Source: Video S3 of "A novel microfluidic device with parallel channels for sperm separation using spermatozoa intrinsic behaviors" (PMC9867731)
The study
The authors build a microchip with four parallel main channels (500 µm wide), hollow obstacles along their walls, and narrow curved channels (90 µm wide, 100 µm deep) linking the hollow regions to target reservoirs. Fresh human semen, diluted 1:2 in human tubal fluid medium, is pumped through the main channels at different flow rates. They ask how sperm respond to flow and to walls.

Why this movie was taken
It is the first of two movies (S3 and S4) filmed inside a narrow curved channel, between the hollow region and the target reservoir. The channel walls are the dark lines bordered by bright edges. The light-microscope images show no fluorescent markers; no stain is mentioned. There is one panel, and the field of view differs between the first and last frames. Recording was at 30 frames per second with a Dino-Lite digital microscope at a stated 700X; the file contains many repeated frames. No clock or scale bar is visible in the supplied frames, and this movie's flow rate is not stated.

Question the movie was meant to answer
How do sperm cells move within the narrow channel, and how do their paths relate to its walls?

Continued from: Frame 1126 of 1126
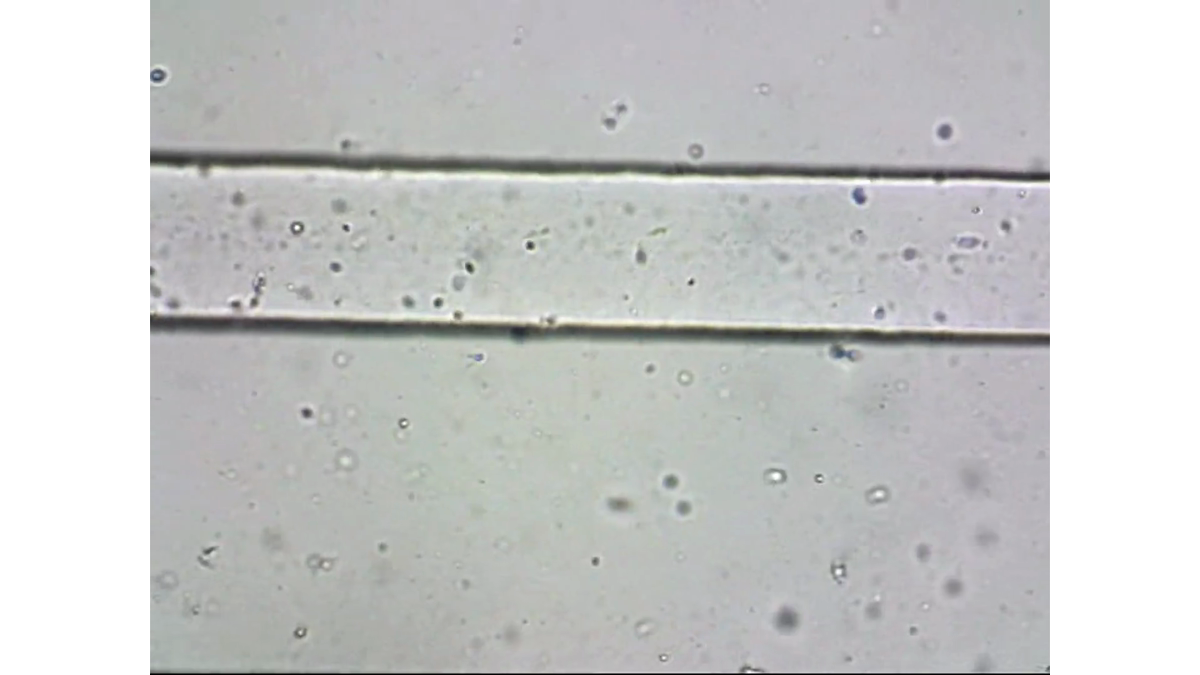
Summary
Sperm swim by dynein-driven flagellar bending, and steric contact and hydrodynamics can hold them at walls [PMC4876399]. Here many bodies stayed anchored while sperm travelled among them, mostly along the side walls, as the view slid toward the reservoir. Times assume 30 frames per second, and speeds assume a 90 µm channel width. From 0 to 7 s, cells ran both ways along the walls near the opening at about 35-70 µm/s; one followed the outer wall round the corner, and another left the inner-side wall where it curved away and crossed to the outer wall. From about 7 to 15 s, swimmers crossed the lumen or followed a wall toward the opening. From about 15 to 27 s and again from 27 to 36 s, cells passed in opposite directions on the same wall at about 30-75 µm/s, with others crossing between walls or running free of them. Flagellar propulsion is very probable, although no tail was resolved.

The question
The movie answers it. Travelling sperm keep mainly to the side walls: in six sharply focused stretches (frames 511-603, 813-907 and 971-1041), about 70% of the sightings of moving cells lay within 12 µm of a wall line, where an even spread across the channel would give about a fifth. They follow walls in both directions, so no single current carries them; a slow drift beneath the swimming cannot be excluded. Contact is temporary. Cells leave at the convex side of the sharp bend (frames 61-121), as reported for human sperm at sharp turns [PMC8443654], and also where no corner is seen (frames 865-916 and 983-1037), and then often meet the facing wall. On the concave side the wall carries a cell round the bend (frames 1-58). Many bodies touching walls never advance, so contact alone is not wall-following. Rheotaxis is not shown, because the local flow is unknown.

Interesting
Several heads in the bend swing 10-15 µm about fixed points while specks outside stay still (frames 1-129). They are probably live sperm tethered to a surface, so not every anchored cell is dead. I am confident of the swinging, moderately of the cause. High-speed phase contrast to show the tails, a viability stain and an anti-adhesion coating would test it.

Wall-followers move toward the opening as well as the reservoir. Walls then guide sperm without telling them which way to go, so filling the reservoir may depend on how many enter rather than on a one-way bias. Confidence is high for two-way traffic and low for the consequence. Longer tracking at the reservoir mouth, with beads to measure flow, would test this.

Angular sheets, one about 50 µm across, and stationary wall clusters share the channel (frames 865-1126). The sheets may be shed squamous epithelial cells and the clusters agglutinated sperm; swimmers still pass the clustered row. I am moderately sure of the first and unsure of the second. Nuclear and cytokeratin staining and an antisperm-antibody test would check both.

